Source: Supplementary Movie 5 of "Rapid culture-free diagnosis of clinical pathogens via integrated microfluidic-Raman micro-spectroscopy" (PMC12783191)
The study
The authors build a microfluidic system that desalts a clinical sample and passes it over electrodes, where an alternating (AC) voltage is meant to act on microbes by dielectrophoresis, so that they can then be identified by single-cell Raman spectroscopy.

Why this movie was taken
It is one of a set testing how different species behave in the chip. Here Klebsiella pneumoniae (a clinical isolate), stained with the red fluorescent dye BactoView Live Red and resuspended in deionised water at about 5000 CFU/ml, is pumped over the interdigitated electrode (IDT) array, seen as parallel vertical stripes. Electrodes are 20 µm wide; the paper does not say whether they are the grey or the black stripes. Flow is 200 µl/min in the methods (the movie legend prints mL/min); flow direction is not given. AC voltage (40 V) is switched on at 5 s and off at 125 s. Single greyscale fluorescence panel, printed clock 1 to 130 s, 130 frames, about 1 s apart. No scale bar.

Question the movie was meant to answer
What do the stained cells do at the electrode array before, during and after the AC voltage is applied, and where are they seen?

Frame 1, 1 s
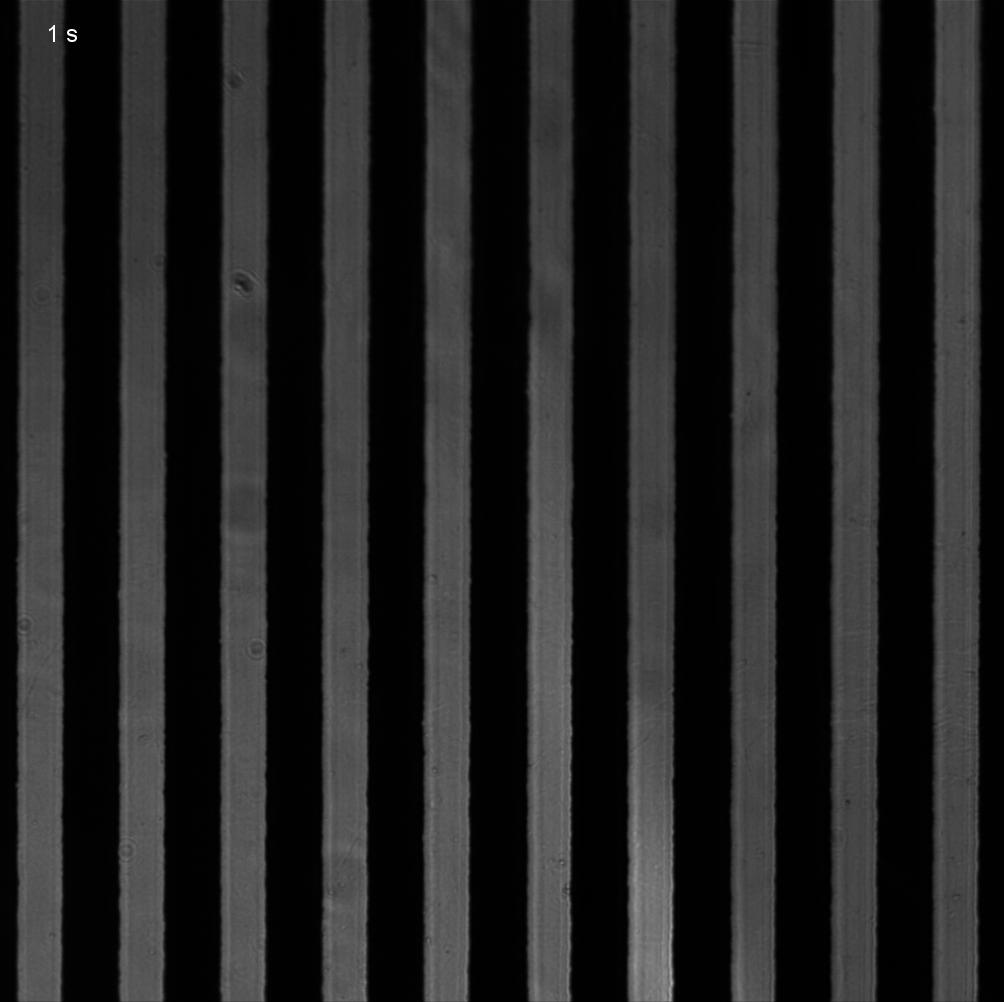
The living part of this system is *Klebsiella pneumoniae*, a Gram-negative rod, typically wrapped in a thick polysaccharide capsule, carried in deionised water over interdigitated electrodes. BactoView Live Red, a nucleic-acid dye, should make each cell a bright point, though it does not report whether the cell is alive. A cell's insulating membrane encloses ion-rich cytoplasm, and its charged envelope also conducts. In water this poor in ions, an AC field can therefore polarise the cell more strongly than its surroundings. Positive dielectrophoresis would then pull it toward the strongest field gradients, usually electrode edges, against the drag of the flow. The experiment tests whether that pull can capture cells at 40 V, and whether they leave when it stops.

The voltage is still off, so drag should dominate, and no distinct bright cell is visible on either set of stripes or along their borders. The array thus starts without recognisable captured bacteria. That fits the dilution: 5000 CFU/ml at 200 µl/min delivers only about 17 colony-forming units per second to the whole chip, and a fast-moving cell could blur beyond detection. The small dark specks and rings on the grey stripes are probably surface marks or debris, since stained cells should be bright.

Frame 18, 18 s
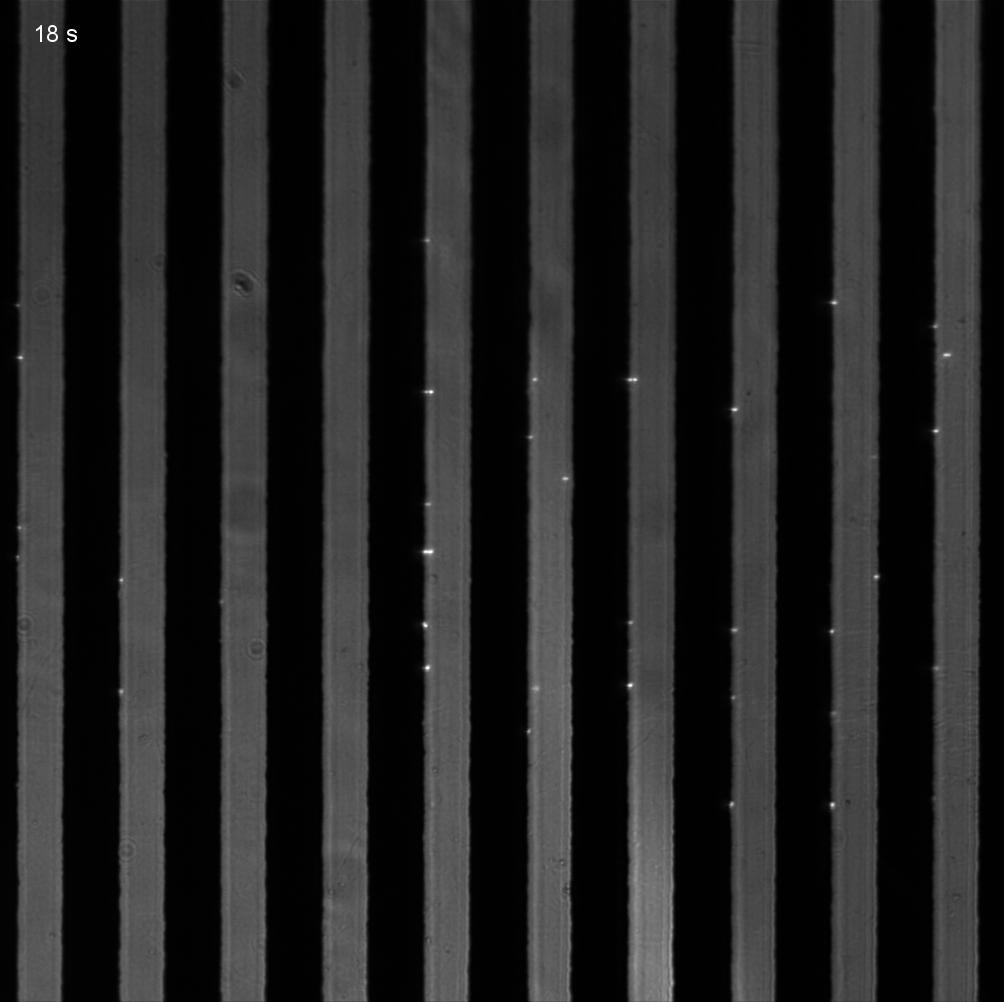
*Klebsiella* cells are being captured from the stream, as expected if positive dielectrophoresis now beats drag. No cell is visible through 5 s, but bright points sit on the stripe borders by 6 s, within about a second of the voltage coming on. They accumulate one by one to just under 40 by 18 s, the gradual build-up expected from a dilute supply. Most cells then stay put, so settling or nonspecific sticking, which need no voltage, explain this onset less well.

Nearly all sit on the same side of each grey stripe. A symmetric electrode field would favour both borders, so flow across the stripes probably breaks the symmetry. The brightest signals extend across the border, perhaps rods aligned with the field or cells chained together by their induced dipoles.

Capture is not absolute: one bright point vanishes between 15 and 18 s while a point level with it on the adjacent stripe brightens, possibly a cell released and recaptured.

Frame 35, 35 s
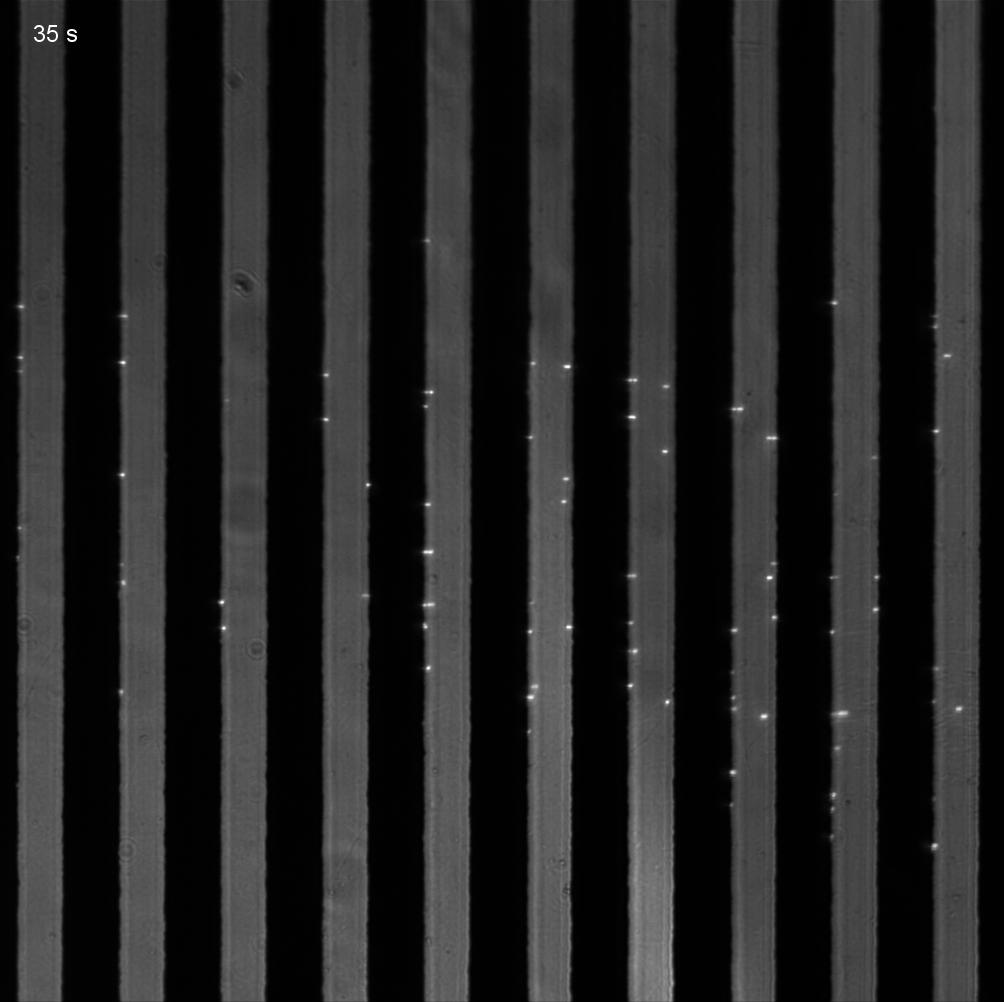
Trapped *Klebsiella* keep accumulating: bright points rise from just under 40 to just over 80 in 17 s, mostly as new cells join others that stay in place. The capture rate shows no clear slowing, at about 2.5 new signals per second, so the edges are probably not full and cell supply may limit the build-up.

The earlier picture of nearly all cells on one border needs revising, because the opposite border has gone from about 3 points to more than 15. Both edges therefore seem able to trap cells, as expected for positive dielectrophoresis, with a bias still favouring the first. Cells remain absent from the ends of the stripes, perhaps because the stream carries few there.

On one stripe, a single point present since 18 s lengthens across the border between 29 and 32 s. A second cell probably joined it by dipole attraction, favouring chaining there over one aligned rod. Holding is still imperfect: a cell seen at 32 s is gone at 35 s, while a new signal appears level with it on the same stripe's opposite border, possibly after recapture.

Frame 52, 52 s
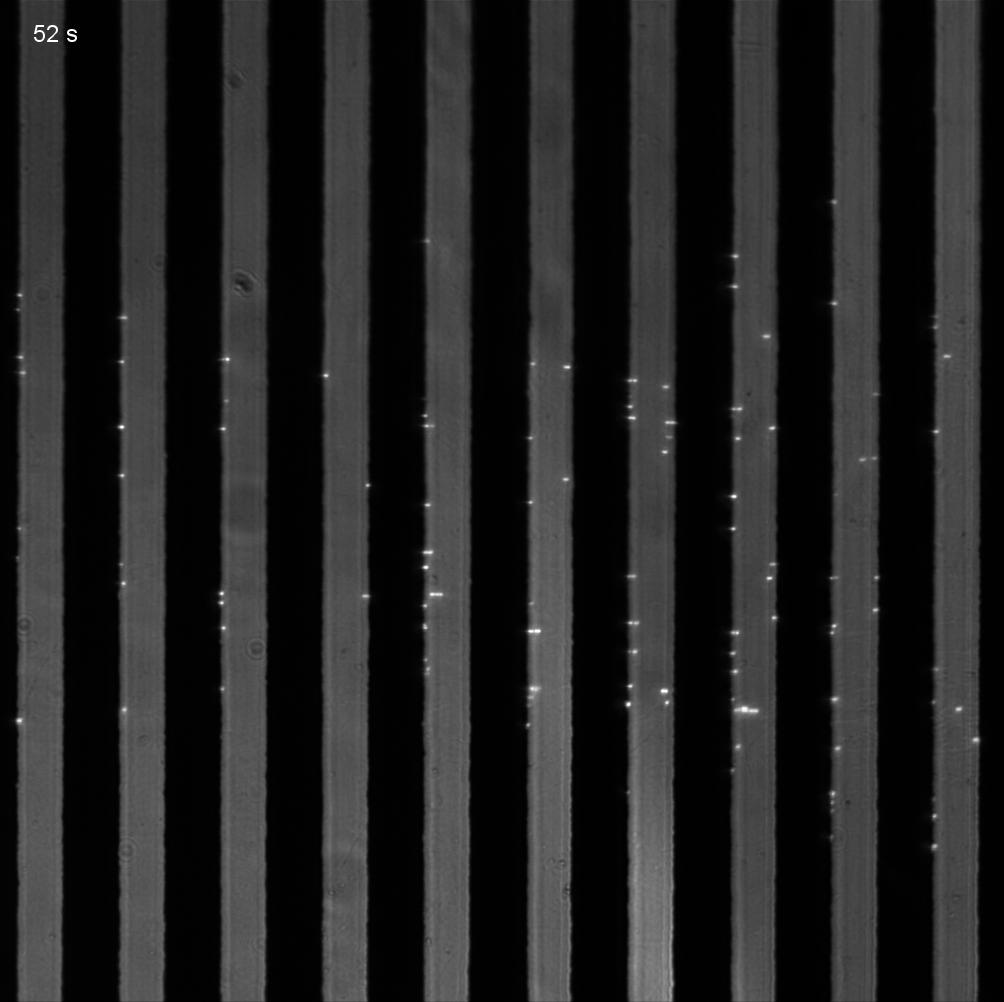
Capture still outpaces loss, and the field holds *Klebsiella* only provisionally: visible signals rise from just over 80 to about 115. The net gain of about 35 is smaller than in the previous interval, about 44. New captures continue at about 2.5 per second, but losses rise from almost none to about one per second, so release rather than a weaker supply explains the slowing.

Released cells seem to hop in one direction. A bright cluster leaves one stripe's favoured border between 35 and 38 s as a chain appears level with it on the neighbouring stripe's favoured border. Later, between 46 and 49 s, signals on two stripes vanish from the less populated border while matching ones appear across the stripe. These shifts suggest flow runs toward the favoured border, making it each grey stripe's downstream edge, where released cells get another chance to be trapped.

The three-part chain persists to 52 s, probably several cells linked by induced dipoles. It lies across the stripe, as expected along the field, although flow probably shares that axis. Cells over the black stripes could be hidden if those are opaque.

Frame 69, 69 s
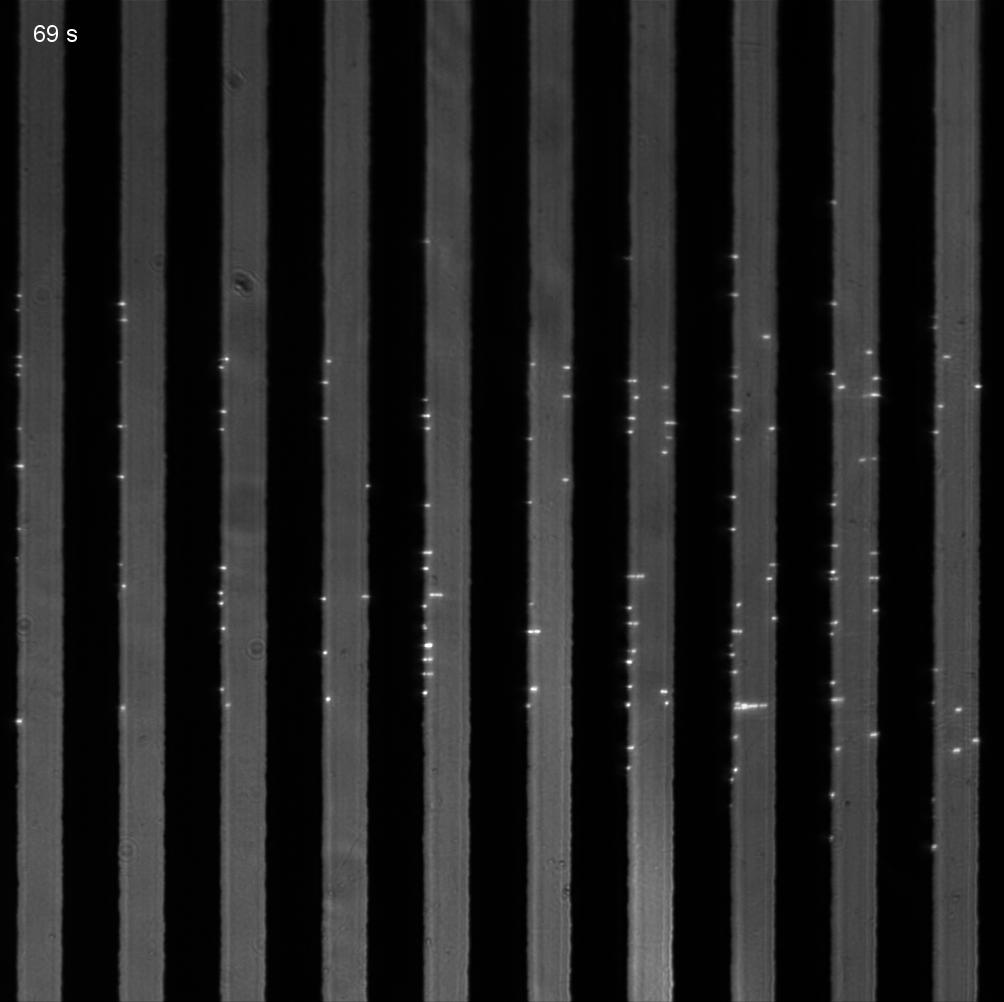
Trapping of *Klebsiella* is still outpacing loss: visible signals rise from about 115 to roughly 155 in 17 s. That net gain of just under 40 slightly exceeds the previous interval's. New captures hold at about 2.5 per second while losses ease, so the earlier dip did not mark edges filling up.

Trapped cells also seem to recruit others. The large chain lengthens in one step between 55 and 58 s, spanning most of its stripe, and then holds. On the neighbouring stripe, a single signal becomes a pair between 66 and 69 s. A polarised cell probably distorts the field locally, drawing another to its end, as described for chains under positive dielectrophoresis [PMC12461443], although flow could help align them.

More than half the signals lie on the four stripes at the inferred upstream end, and the less populated border gains mainly on the first two. This fits early electrodes depleting the stream and supports the proposed flow direction, though uneven field or flow could produce the same pattern.

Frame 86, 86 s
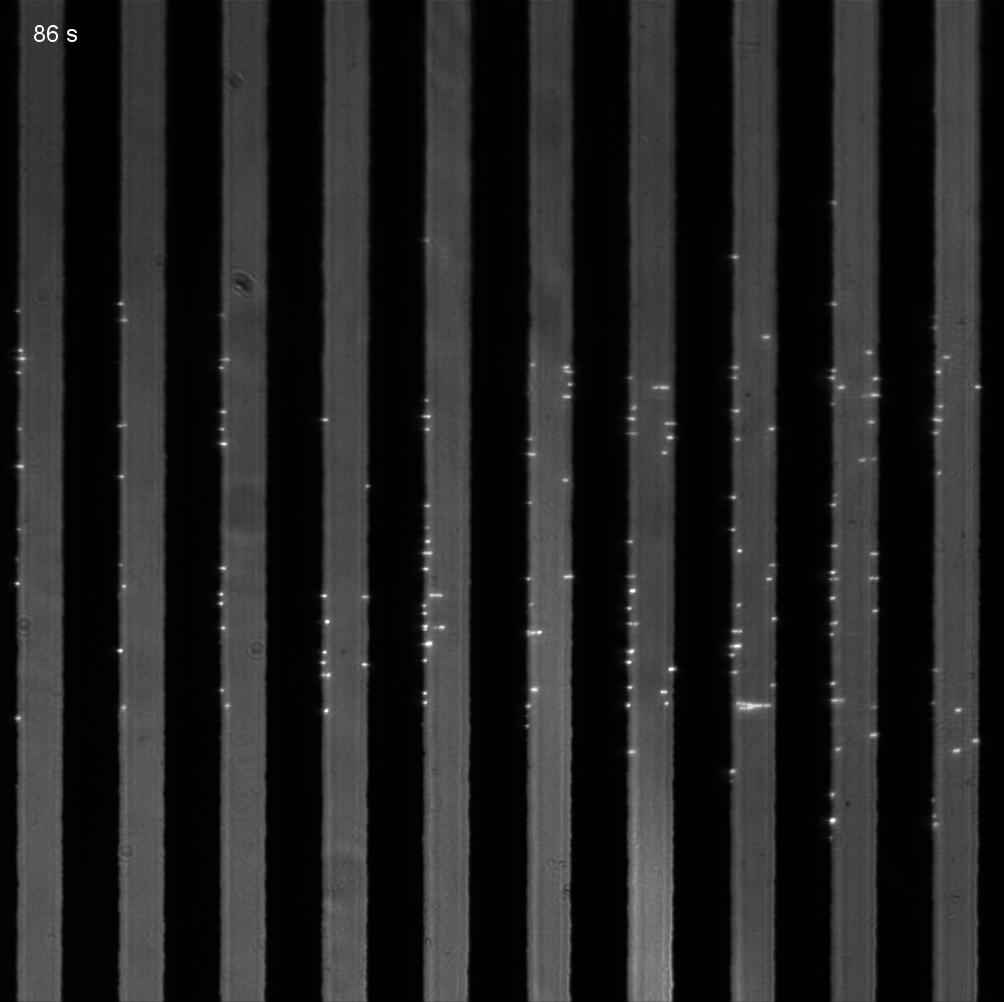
Capture and release of *Klebsiella* now run side by side, with capture still ahead: visible signals rise from about 155 to just under 180. The net gain of about 22 is below the previous interval's, but arrival and release both vary, so this does not establish saturation. Division takes tens of minutes at best in bacteria like these, so it cannot explain the rise.

Release appears to pass cells down the array. Between 69 and 72 s, a chain on one favoured border loses its outer part as a bright signal appears level with it on the facing border of the next stripe. By 77 s, two cells have left a neighbouring stripe and several signals have appeared at similar levels on the one beyond. Both shifts support the inferred flow direction, although fresh arrivals could mimic transfer.

Cell-to-cell attraction probably continues too: single signals become pairs by 75 s and between 83 and 86 s. The large chain persists but now looks forked, perhaps as cells align beside it.

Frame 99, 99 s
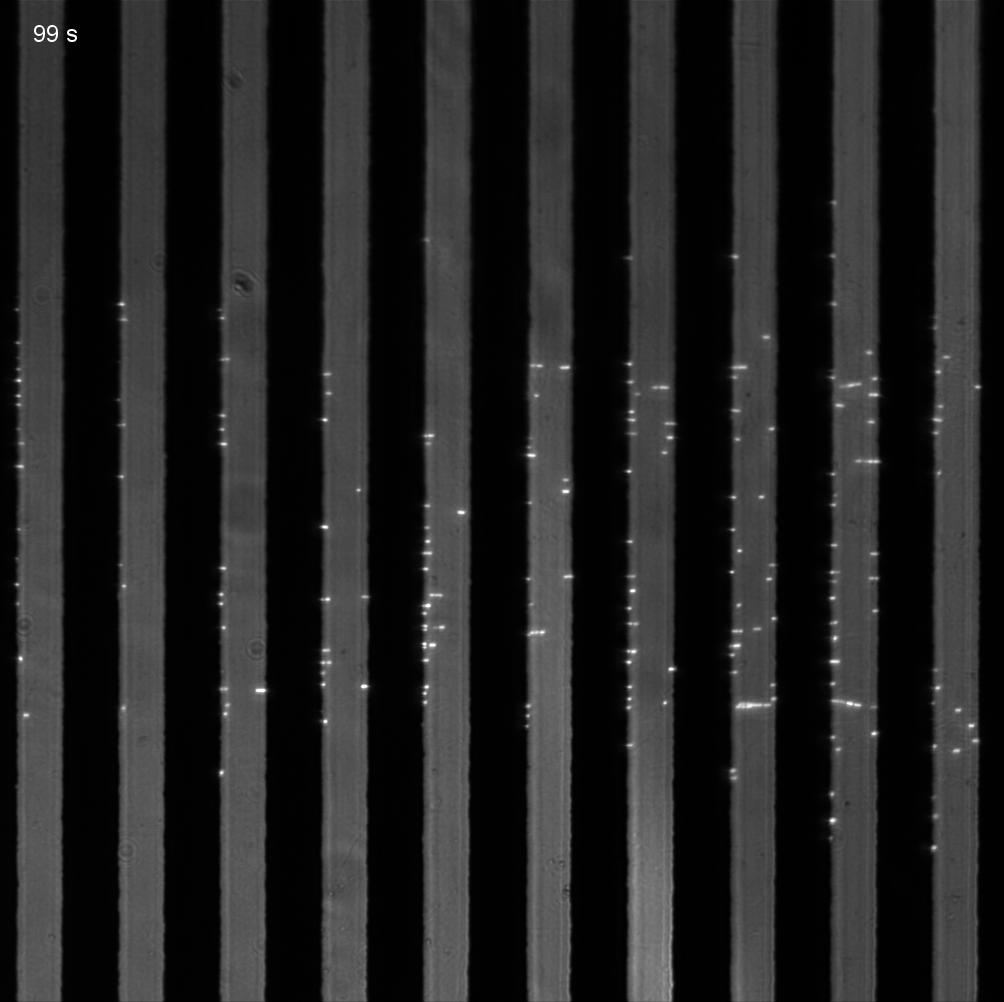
Trapped *Klebsiella* are increasingly captured end to end, probably because each polarised cell offers the next a local field gradient. On the stripe just upstream of the large chain, a single signal becomes a pair by 93 s and a multi-part chain by 99 s. Two other signal groups on that stripe extend too. The large chain's fork closes by 88 s, suggesting its side cells aligned, although one cell swinging into line would look similar.

Release also continues, with the clearest hop so far: a bright signal leaves one favoured border after 93 s, a match of nearly equal brightness appears level with it on the next stripe's facing border at 95 s, and another on the stripe beyond by 97 s. This strengthens the inferred flow direction.

The build-up speeds up: visible signals rise from just under 180 to about 215, roughly three per second against little more than one before, so saturation is not evident. Either more cells are arriving or trapped ones are catching a larger share. The last downstream stripe also gains several signals, so upstream edges probably let some cells through.

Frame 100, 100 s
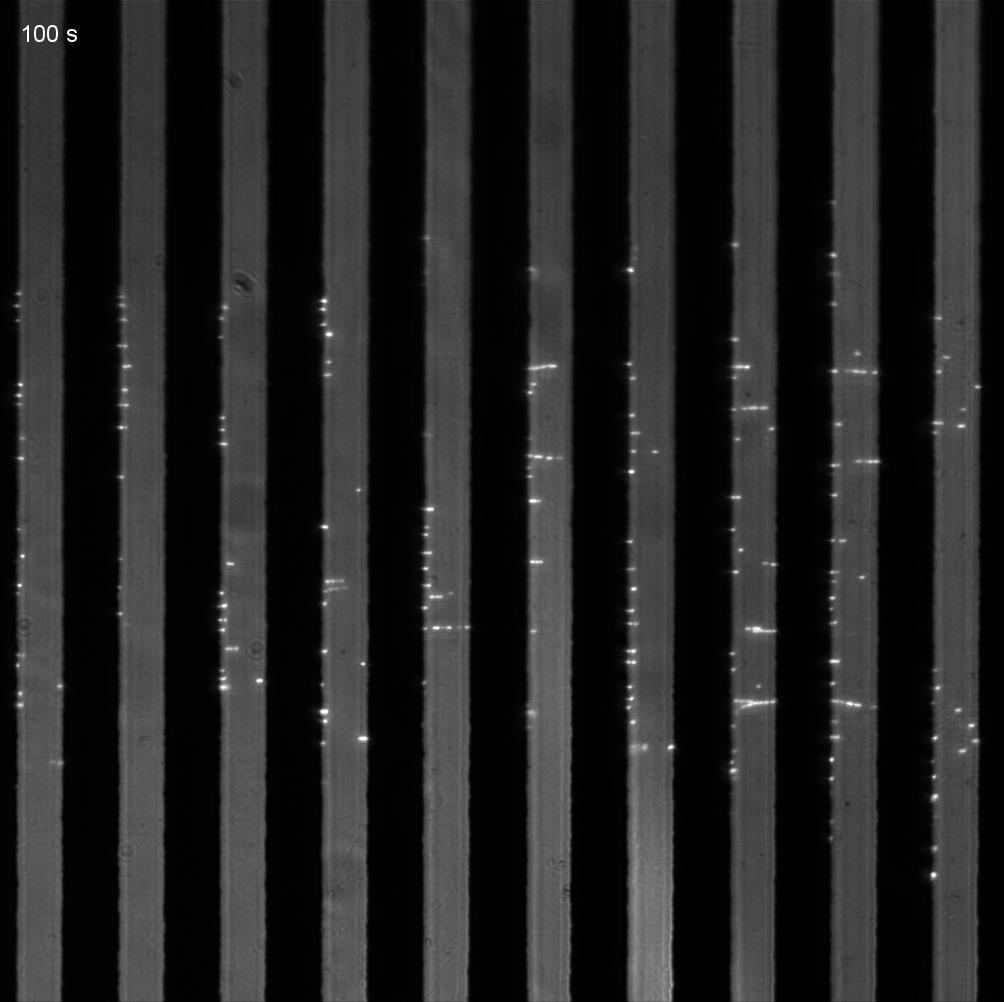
The trapped *Klebsiella* population is abruptly reshuffled, unlike the one-by-one turnover before it. Within a single clock second, about half the signals lose their place and others appear or extend on nearly every stripe. The total also steps up, from about 215 to 240, with some 15% more stain fluorescence, roughly ten times the usual gain per second. Many cells were probably released and recaptured, but extra cells must have been caught as well.

The facing, upstream borders of several mid-array stripes lose most of their cells, while several stripes farther downstream gain signals. On one mid-array stripe, a facing-border signal disappears as the pair level with it becomes a longer chain. Nearby, another chain now spans its whole stripe. This fits movement along the inferred flow, followed by dipole-driven chaining. Displaced cells also tend to reappear several micrometres along their own stripe, mostly toward the same end, so the push probably had a component along the edges.

A flow surge could explain such synchrony and the extra cells; a brief voltage dip or a gap in the recording is also possible. Some facing-border cells and several chains stay put, so holding strength probably differs or some cells adhere. The large chain is forked again, so its earlier closure was not lasting alignment.

